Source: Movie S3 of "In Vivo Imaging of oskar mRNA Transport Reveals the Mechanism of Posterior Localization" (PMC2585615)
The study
The authors film oskar mRNA particles in living Drosophila oocytes, in wild type and in mutants, to test competing models of how this mRNA reaches its place in the oocyte during mid-oogenesis (stage 9).

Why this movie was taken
It is a wild-type reference recording. The oskar transcript carries 10 MS2-binding sites (oskMS2) and is bound by MS2-GFP, so small bright particles report oskar mRNA directly. Large grey round structures are yolk vesicles, also visible by wide-field imaging. Imaging is wide-field with deconvolution, in a single focal plane; the posterior pole is to the right. The caption gives 120 time points, 0.672 s apart (about 80 s), played at 20 fps. The file has more frames than this and ends on a magnified region with coloured lines; these are drawn particle tracks, not fluorescence. That later part is not described in the caption, so its timing and any repeats are unsure. Scale bars: 20 µm at the start, 5 µm in the magnified view.

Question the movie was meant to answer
How do individual oskar mRNA particles behave in the cytoplasm of a living wild-type oocyte, and do they differ in the type, speed or direction of motion?

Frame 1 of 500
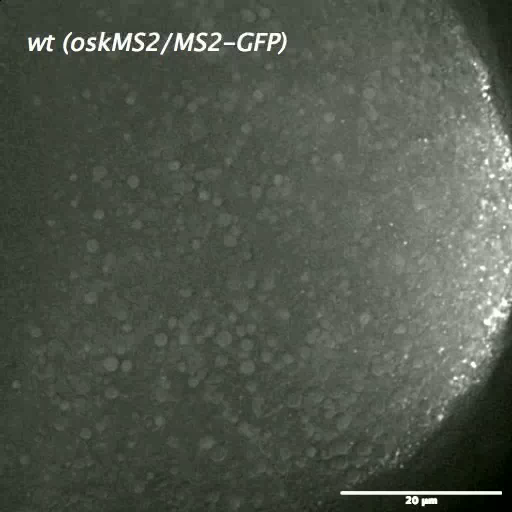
The stage 9 oocyte is gathering oskar mRNA at its posterior pole, where the transcript will specify the abdomen and germ line. From other work, nurse cells make oskar mRNA and pass it into the oocyte's anterior, and the RNA, packaged with proteins such as Staufen, needs microtubules and the plus-end motor kinesin-1 to reach the posterior. Translation is largely restricted to that site, so misplaced mRNA would endanger body patterning. How the particles cross the cytoplasm is the open question: kinesin could carry them along a polarized microtubule network, clear them from the anterior and lateral cortex, or stir the cytoplasm until diffusing particles are trapped by a posterior anchor. These models predict different speeds, directions and proportions of moving particles.

Localization is already well advanced here. MS2-GFP-labelled particles crowd the posterior cortex, in places merging into bright clusters, and thin out along its flanks. A few separate particles lie deeper in the cytoplasm, perhaps still in transit, while the yolk-filled interior farther anterior holds almost none that can be resolved. The haze near the pole is probably out-of-focus particles and unbound MS2-GFP. One frame cannot distinguish travelling from anchored RNA; the yolk vesicles will help reveal any bulk flow.

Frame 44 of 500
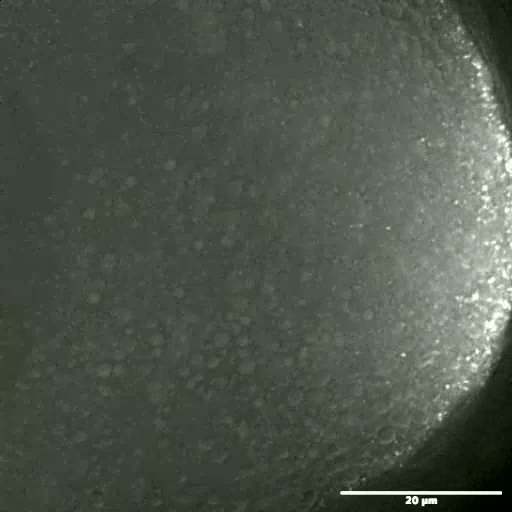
Most of the oskar mRNA that can be followed is not travelling, but one particle makes a clear run away from the posterior pole. About 16 s in, an MS2-GFP particle appears just beside a persistent bright one and moves roughly 2.5 µm anteriorward in under 5 s, near 0.5 µm/s, before fading. Such a steady path at that speed fits a motor on a microtubule whose plus end points away from the pole, or a minus-end motor such as dynein, better than diffusion. In the first 6 s a much fainter particle farther anterior also seems to run several micrometres, mostly sideways.

The persistent particle meanwhile stays within about a micrometre, and another neighbour holds on for most of the interval and then vanishes, probably by leaving focus. These particles are either loosely held or diffusing slowly in the crowded cytoplasm.

The yolk vesicles drift at only about 0.01-0.02 µm/s, far too slowly to carry the runs, so bulk streaming is not sweeping RNA along here. Their fading more likely reflects bleaching or focus drift than yolk loss.

Late on, particles just inside the posterior cortex form a short row pointing inward, and a faint pair of spots appears anterior to the persistent particle. Both could mark RNA on microtubules, though particles entering focus could look alike.

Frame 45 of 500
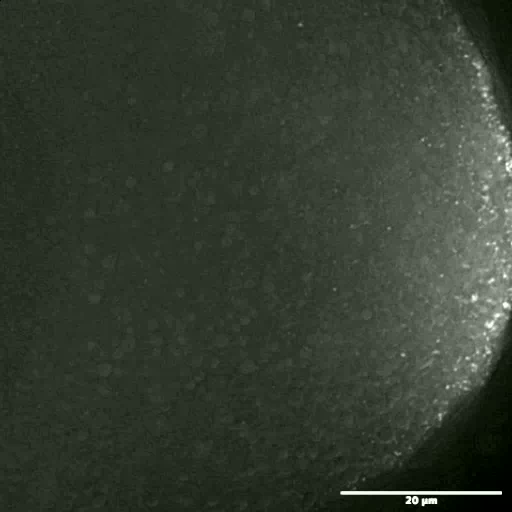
One oskar mRNA particle takes a motor-sized step toward the pole while most of the oocyte's RNA stays put. The faint streak anterior to the persistent particle is really two spots: the far one keeps its place, while the near one moves about 0.7 µm posteriorward in this 0.67 s step. That is about 1 µm/s, faster than the average published for kinesin-driven oskar mRNA (about 0.4-0.5 µm/s; PMC5643094). A single step could still be a different particle entering focus.

The whole field darkens at once, including yolk and the area outside the oocyte, so this is a change in exposure or display, not RNA loss or sudden MS2-GFP release. The posterior crescent and the brighter isolated particles keep their places, as expected if most RNA is anchored or paused. In the inward-pointing row near the cortex, the brightest particle stays while its neighbours weaken, so the row gives no sign of transport in this step.

Two small particles become distinct in the cytoplasm in front of the pole. They probably entered focus or became clearer as the contrast changed; neither shows a traceable path.

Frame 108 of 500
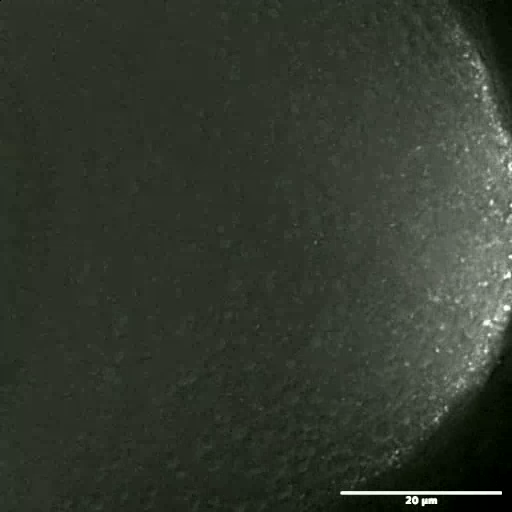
Several oskar mRNA particles now run at once in different directions, so RNA near the pole is neither all anchored nor carried one way. In front of the crescent, one MS2-GFP particle moves about 2 µm posteriorward, then a neighbour follows nearly the same route, near 0.7 µm/s. A third passes close to a bright stationary particle, heads anteriorward and then turns sideways along the cortex. A shared direction would be expected from flow, whereas motors on differently oriented microtubules would explain the mixture.

A cluster just inside the posterior cortex, probably the brightest member of the earlier inward-pointing row, behaves more slowly. It shifts about a micrometre for half the interval, then stretches 2-3 µm anteriorward and breaks into a row. The two leading spots advance together by about 1-1.5 µm, near 0.2 µm/s, while a trailing spot barely moves, and then they fade. RNA pulled slowly along a microtubule could explain this; local cytoplasmic drift or particles crossing focus is still possible.

The persistent particle noted earlier stays close to its place until it fades, without an obvious run. The posterior crescent remains in place while it and the surrounding cytoplasm dim together, so bleaching or focus drift explains this better than RNA loss.

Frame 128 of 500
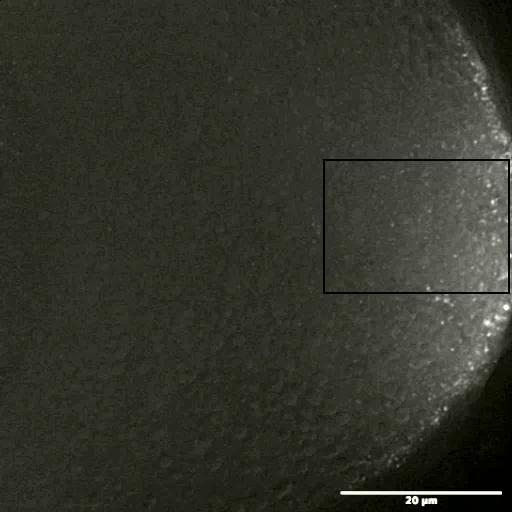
Most resolvable oskar mRNA in front of the pole stays paused through the last roughly 8 s of live recording. A lone MS2-GFP particle in the cytoplasm hardly moves, and a small group nearer the crescent keeps its place, its members shifting by roughly half a micrometre and changing in brightness. A typical kinesin run of about half a micrometre per second would have covered several micrometres, so these particles are probably tethered, or confined by the crowded cytoplasm. The nearby yolk again shows no streaming that would carry them.

At the posterior cortex most bright clusters persist. One weakens and looks more elongated, but this could be slight movement or focus change, so it does not show RNA release.

Once the box appears, the particle pattern is identical from frame to frame, as expected if the final time point is being held. That stillness is not evidence of anchoring. The box picks out the cytoplasm just anterior to the pole, where particles are sparse enough to follow singly.

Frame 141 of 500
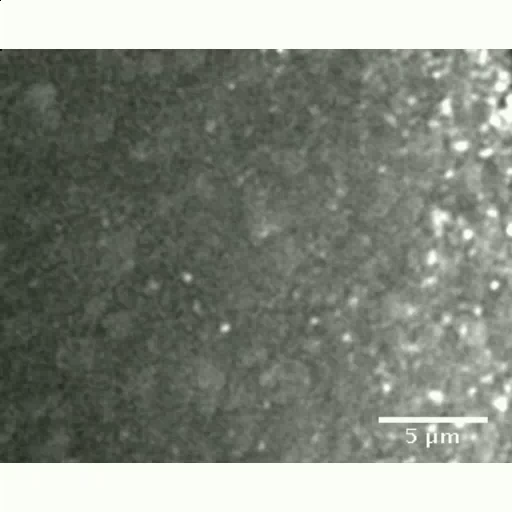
The magnified view shows oskar mRNA as separate particles across the 23 µm of cytoplasm in front of the pole, from dense near the cortex to sparse farther anterior. Nothing new has happened in the oocyte: the contrast is rescaled, and the isolated particles do not clearly match the held frame, so this is probably a replay from another time point.

Most particles are compact spots about half a micrometre across, near the optical limit, so each is probably an RNA-protein complex of unresolved size. Their brightness varies, which could reflect different numbers of oskMS2 transcripts or different depths. Two bright ones lie roughly 13-15 µm from the view's posterior edge. At half a micrometre per second, an uninterrupted run over that distance would take about 30 s, so the pauses seen earlier should strongly limit delivery. Broader, dim round patches are probably yolk vesicles. This single view gives no direction of travel.

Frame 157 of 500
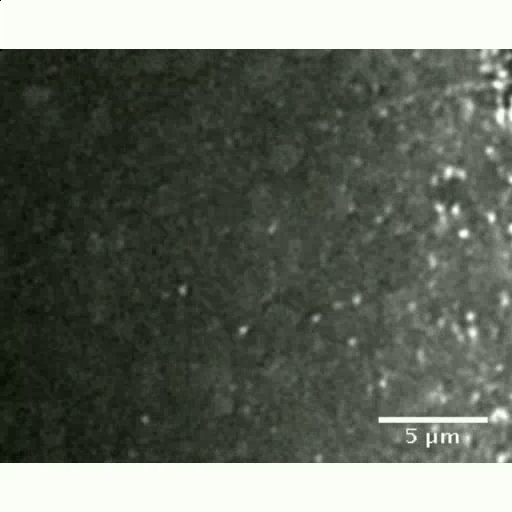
One oskar mRNA particle crosses the anterior part of the view in a fast run, while its neighbours move slowly or not at all. In the first 3-4 s its MS2-GFP signal travels about 3 µm along a gentle curve, mostly sideways but ending closer to the pole, and then fades. At one time point per frame this is about 0.9 µm/s, which fits a motor on a microtubule rather than diffusion. The particle is faint and smears as it moves, so its end may be loss from focus.

Near the posterior cortex, one bright particle follows a curved path for nearly 2 µm, mainly along the cortex, while a particle about a micrometre away stays put. It averages roughly 0.2 µm/s over about 11 s, slow for a sustained kinesin run. Intermittent motor pulling could explain this, but so could local cytoplasmic motion. Farther anterior, one particle creeps about 0.8 µm toward the pole and then stops. Such independent movement argues for local forces rather than bulk flow.

A beaded streak about 5 µm long also links the dense cortical RNA to the cytoplasm. It lasts several frames, so it is not one fast particle blurred by motion. RNA strung along a microtubule is plausible, but no bead shows clear progress.

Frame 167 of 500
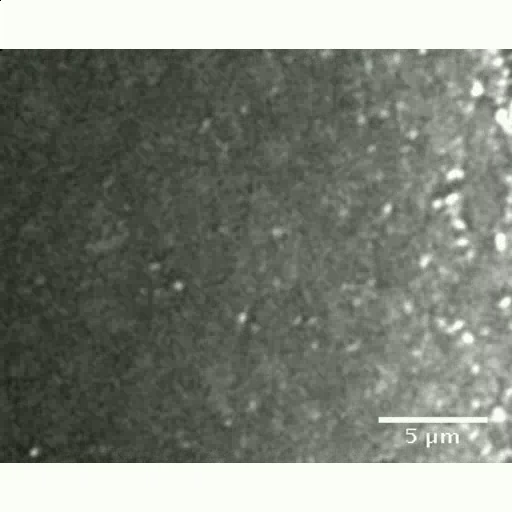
Most oskar mRNA particles stay confined, but one starts a motor-like run away from the pole. The interval lasts about 7 s. The two bright MS2-GFP particles farther anterior drift only about 0.3 and 0.6 µm, far less than a steady kinesin run. Late on, a new particle appears about a micrometre from one of them and moves about 0.9 µm, mostly anteriorward, in 1.3 s, near 0.7 µm/s. It is seen in three successive positions along nearly one line, so a motor pulling it along a microtubule is more likely than separate particles entering focus. Another newcomer appears farther anterior and then stays put.

Near the posterior cortex, two particles draw together into one compact signal and then separate, so they probably passed close or overlapped rather than fused. In a nearby pair, one member creeps over half a micrometre anteriorward while its partner moves less, again favouring local forces over flow.

The beaded streak is gone; whether its RNA moved or left focus is unclear. The general brightening, shared by the whole cytoplasm, does not indicate RNA gain.

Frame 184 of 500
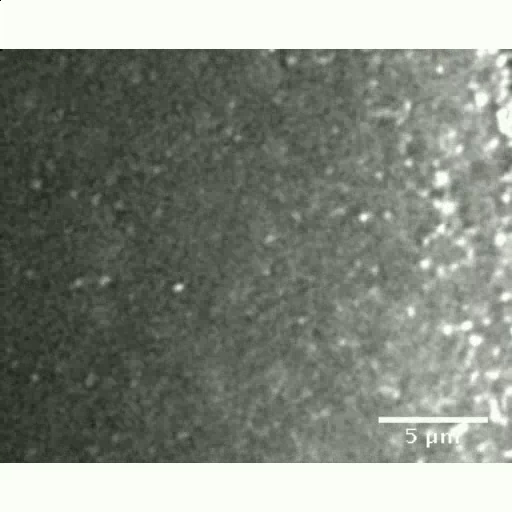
An oskar mRNA particle makes a sustained run away from the pole, the clearest directed transport so far. The newcomer seen last time keeps moving anteriorward past its bright neighbour, covering about 2 µm more in 4 s before its MS2-GFP signal weakens; its whole visible path is about 3 µm at roughly 0.5 µm/s. That persistence fits a motor on a microtubule far better than diffusion. The neighbour stays within about half a micrometre, so flow did not carry the runner.

In front of the posterior crescent, one particle seems to give rise to a second. Its signal holds still, stretches anteriorward, then resolves into two spots about 1 µm apart, one near the original place and one displaced anteriorly. Most of the separation takes roughly 5 s, fastest near 0.4 µm/s, and both spots then pause. A short motor-driven run that separated two overlapping complexes could explain this, although a new particle entering focus is possible.

A cluster nearer the cortex compacts and creeps about 0.6 µm anteriorward, while another group farther along shifts slightly posteriorward, again arguing against common flow. The second of the two bright particles farther anterior vanishes without a traceable run, probably by leaving focus.

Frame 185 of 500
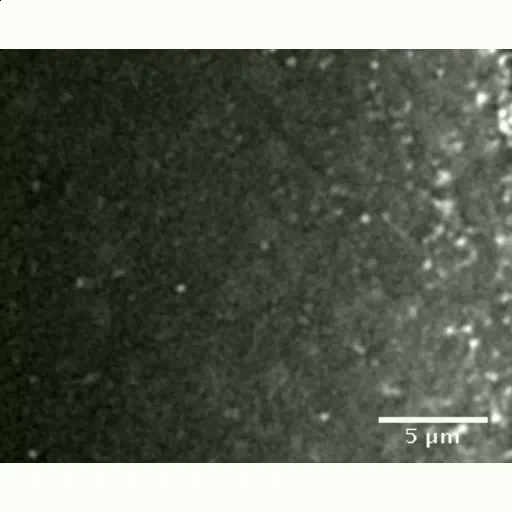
Most of the oocyte's oskar mRNA pauses over this single step, but a few faint particles run. The bright particle farther anterior, the one in front of the crescent and the tight trio nearer the cortex each shift only about 0.1-0.2 µm. One member of an anterior pair moves about 0.7 µm toward the pole while its partner stays, near 1 µm/s. A small particle in the middle of the cytoplasm steps a similar distance posteriorward, and a very faint one farther anterior moves sideways. Steps of this size suit motors on differently oriented microtubules, though across one step a different particle entering focus would look the same. Two compact particles also become distinct, without paths.

The whole field darkens together, so no RNA was lost. The similar darkening, with two newly distinct particles, at frame 45 indicates that the magnified view replays the recording from its start, one time point per frame. The near spot of this pair is therefore the one that stepped toward the pole in that frame.

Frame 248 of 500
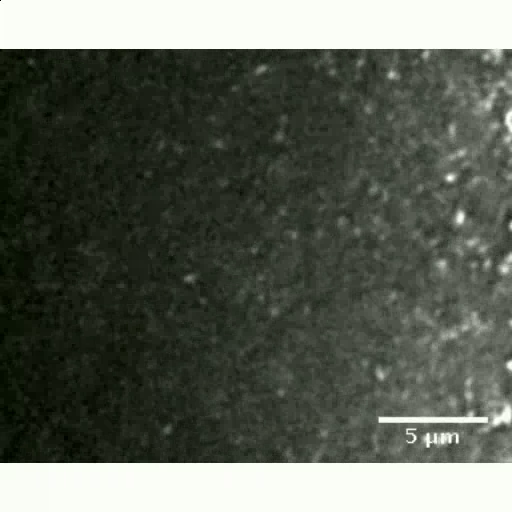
Several oskar mRNA particles run early in this 42 s interval, while most RNA near the posterior pole stays confined. In front of the crescent, one MS2-GFP particle waits, then a second starts from nearby and moves over 2 µm posteriorward along nearly the same route, near 0.7 µm/s. A third approaches a bright stationary particle, overlaps it, emerges anterior to it and turns sharply sideways, near 0.5 µm/s. Two particles sharing a path while another turns off elsewhere is what motors on separate microtubules would produce, and flow would not.

The bright stationary particle in front of the crescent keeps its place for about 17 s and then fades. Two bright clusters just inside the cortex persist: one stays within about 0.4 µm, and its neighbour creeps about 0.9 µm, mainly along the cortex. At roughly 0.02 µm/s this probably reflects RNA shifting with local cytoplasm. The bright particle farther anterior also fades, and a similar spot later lies about 0.6 µm away, perhaps the same RNA back in focus.

The tight trio nearer the cortex gives way to a dim row about 2.5 µm long. The late dimming is shared by the cytoplasm and does not show RNA loss.

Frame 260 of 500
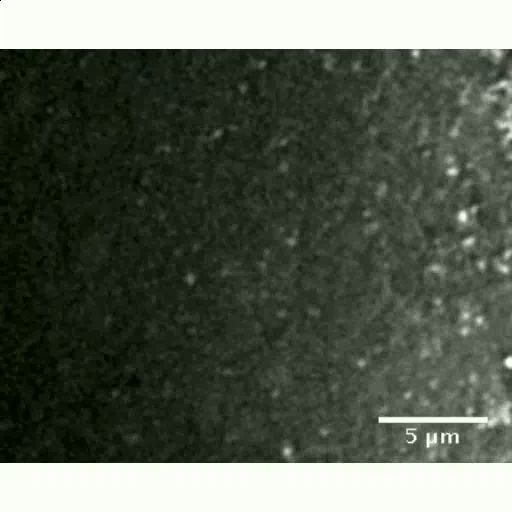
Most oskar mRNA stays confined over this interval, about 8 s at one time point per frame, but one small particle seems to make progress. In the sparse anterior cytoplasm, this MS2-GFP spot can be followed about 1.5 µm away from the pole, fastest at first (near 0.4 µm/s) and then slower as it dims. A weakly processive, interrupted motor run could explain this, and its direction again suggests that transport is not exclusively posteriorward. Local flow is less likely but not excluded: another isolated particle, about 7 µm away, stays within about 0.1 µm.

Near the cortex, the two persistent clusters shift only about 0.1-0.3 µm. The dim row becomes three compact spots again, so it was probably the earlier trio, or neighbours, moving through focus.

A faint thin line lasts several frames anterior to the crescent. It might be RNA along a microtubule, but no particle visibly travels along it.

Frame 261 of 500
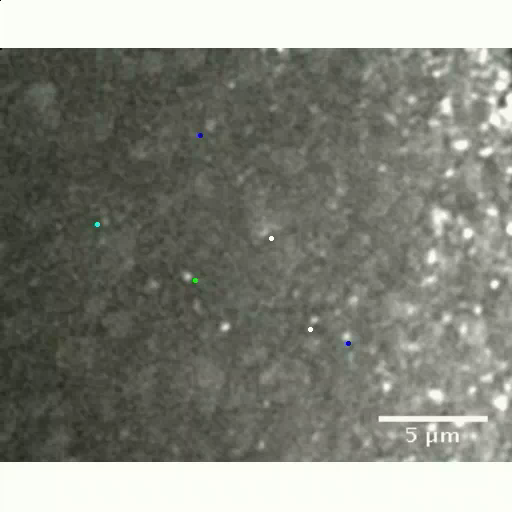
The oocyte did not suddenly gain oskar mRNA here: the recording has restarted. The two bright particles about 13-15 µm from the view's posterior edge, noted at frame 141, are back, exactly 120 frames later. This strongly supports one time point per frame and the speeds estimated above. The jump therefore compares the end of about 80 s with its beginning. MS2-GFP particles and cytoplasm are both brighter at the start, so the later dimming probably reflects bleaching, focus drift or display changes rather than RNA loss.

One of those two bright particles lies within about 0.2 µm of a spot visible at the end. It may be one tethered complex, although its identity could not be followed throughout.

Six drawn markers now pick out candidate particles, several beside visible RNA spots, in the sparse cytoplasm anterior to the crescent. They show no direction yet, and because they leave out the crowded cortex and many paused particles, their number cannot give the moving fraction.

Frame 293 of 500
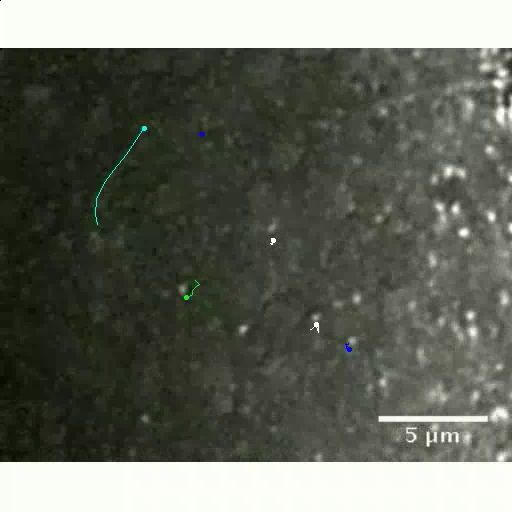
One oskar mRNA particle makes the clearest fast run so far, while the other five tracked particles move little. Each time point now fills two frames, so the interval lasts about 11 s. The drawn track covers about 5 µm along a smooth curve within the first 6 s, mostly sideways but ending about 2 µm closer to the pole. Its speed averages about 0.8 µm/s and reaches roughly 1 µm/s, and then the track ends. Such a long, smooth path fits a motor on a bent microtubule, probably kinesin-1, rather than diffusion. A faint MS2-GFP signal keeps pace for much of the way, so the run is real, but where the track ends the RNA could have paused or left focus.

The others end only about 0.1-0.9 µm from their starts. Their small, irregular paths suggest tethering or slow diffusion in crowded cytoplasm, and the contrast argues against common flow.

Near the cortex, the beaded row seen before in this replayed stretch becomes a thin line about 6 µm long, possibly RNA along a microtubule bundle.

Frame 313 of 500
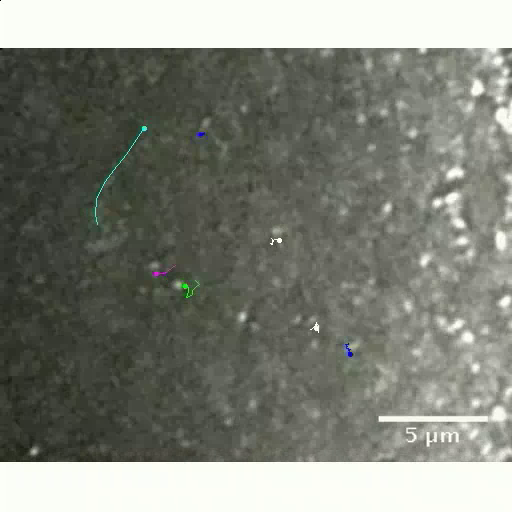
A second tracked oskar mRNA particle makes a motor-like run, this time away from the posterior pole. It becomes distinct about 1 µm from a confined neighbour, then moves about 0.9 µm in some 1.3 s, near 0.7 µm/s, with most of the displacement anteriorward. A bright MS2-GFP spot shifts together with its drawn track, so this run is better verified than the earlier 5 µm one. It is the newcomer seen at frame 167, replayed. It may be driven by kinesin-1 on a microtubule whose plus end points away from the pole, as a weakly biased network would allow, or by a minus-end motor such as dynein.

Over the full 7 s, the confined neighbour creeps only about 0.5 µm by its marker, and the other four followed particles about 0.3 µm or less, which argues against common flow. The fast track does not resume.

Near the cortex, a bright pair merges into a short rod and then resolves into several spots, probably rearranging or passing through focus.

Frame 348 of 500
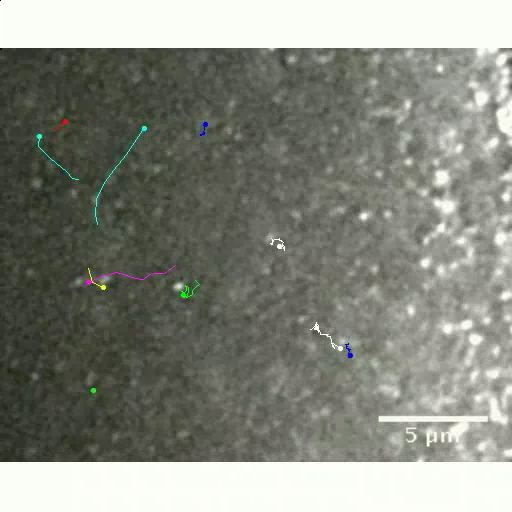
The anteriorward oskar mRNA run described last time was only the beginning of a longer one. Its track extends another 3.1 µm or so over about 7 s, fastest near 0.7 µm/s, giving a net displacement of about 4 µm before it ends. This persistence in one direction fits motor transport along a microtubule much better than diffusion, and a bright MS2-GFP spot keeps pace until it fades near the end.

A second, smooth track goes about 2.7 µm anteriorward and sideways, at roughly 0.3 µm/s. Meanwhile, a formerly confined particle creeps irregularly about 1.4 µm, partly toward the pole, while a neighbour near its path stays put. Late on, two short new tracks progress about 0.7-1.1 µm, both gaining ground toward the pole, one starting where the long run ended. Opposite motion this close argues against bulk flow and suggests microtubules of mixed polarity or opposing motors.

The other tracked particles shift only about 0.5 µm or less over this 11-12 s. Near the cortex, a faint streak extends anteriorward from a bright rod, then disappears, without showing whether RNA travelled along it.

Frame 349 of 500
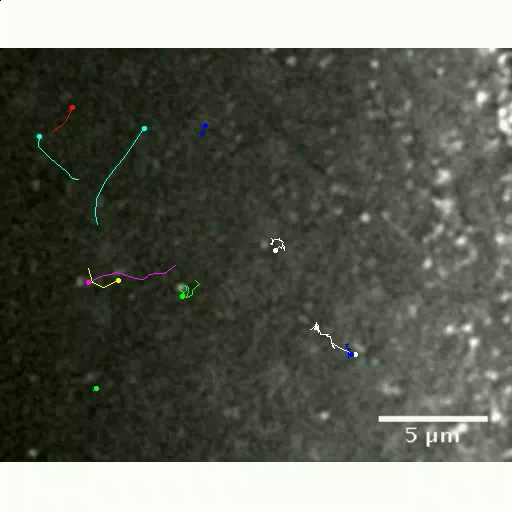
Three oskar mRNA particles run at once, in different directions, while their neighbours stay confined, which fits motors on differently oriented microtubules rather than flow. Each track advances about 0.7-0.8 µm in this step of one time point, near 1.1-1.2 µm/s, faster than the published average for oskar mRNA (PMC5643094) but only over a single step. One, formerly creeping, passes a neighbour that barely moves (under 0.1 µm) and heads posteriorward and sideways, so a slow particle can switch to fast transport. Another continues toward the pole, and its MS2-GFP spot vanishes from its old place and reappears beside the advanced marker. The third moves mainly sideways. The remaining followed particles shift about 0.3 µm or less. The markers sit roughly 0.4 µm off the RNA, so the spots themselves can be checked, although the third is very faint.

The field-wide darkening again comes with two newly distinct particles, as at frames 45 and 185. It is the same moment seen a third time, and not a loss of RNA.

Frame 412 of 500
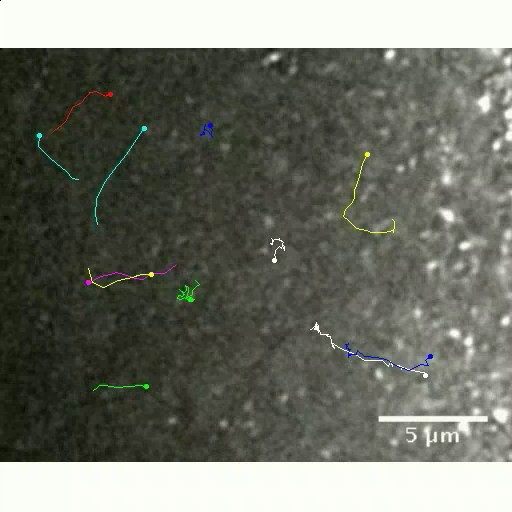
The oocyte now shows its clearest posteriorward transport: five of the six running oskar mRNA particles end 1.5-3.7 µm closer to the pole over about 21 s. Tracking of three farther anterior ends within the first 5 s or so, perhaps because their RNA left focus. Nearer the crescent, the formerly creeping particle runs 1.6 µm and pauses. The particle that had been sitting beside its path then starts, overtakes it at about 0.7 µm/s and follows almost the same route; the first later resumes along it. Two particles sharing a path, each starting and pausing separately, suggests kinesin-1 on a common microtubule or bundle.

A new particle nearer the cortex instead heads anteriorward, then bends sharply sideways at about 0.5 µm/s, perhaps switching microtubules. The bright MS2-GFP spot it passes barely moves, and three other tracked particles stay confined, again arguing against flow. Moving spots accompany the drawn paths, so the runs are real. Mixed directions with more posteriorward runs fit a weakly polarized network, and larger surveys find about 65% of oskar mRNA runs heading posteriorly (PMC5643094), but these tracks were selected.

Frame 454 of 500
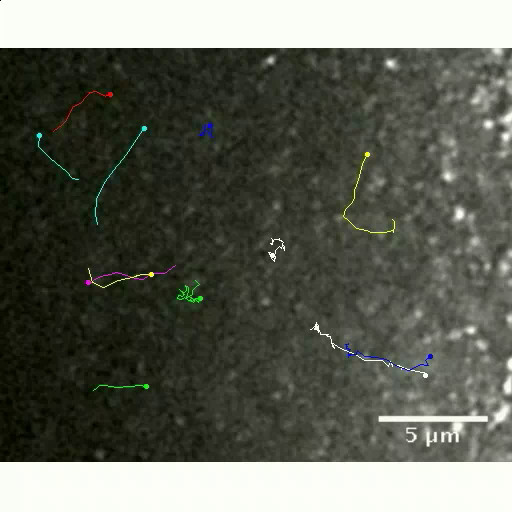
The oocyte starts no new tracked oskar mRNA run over these roughly 14 s, and only small movements can still be followed. One tracked particle jitters and ends about 0.45 µm closer to the pole, another loops back within about 0.2 µm, and a third barely changes. Such reversals suit RNA that is loosely tethered or diffusing slowly in crowded cytoplasm. The ends of the completed runs do not jitter at all, which no particle would do, so their tracking has probably ended with the RNA out of focus or too faint.

Near the cortex, two neighbouring MS2-GFP spots creep about 0.4-0.5 µm posteriorward, near 0.04 µm/s, before one dims. Shared slow movement could be local cytoplasmic drift. In a nearby pair, one member instead swings about half a micrometre along the cortex while its partner stays, then both blur into a short, beaded rod. No bead visibly travels anteriorward.

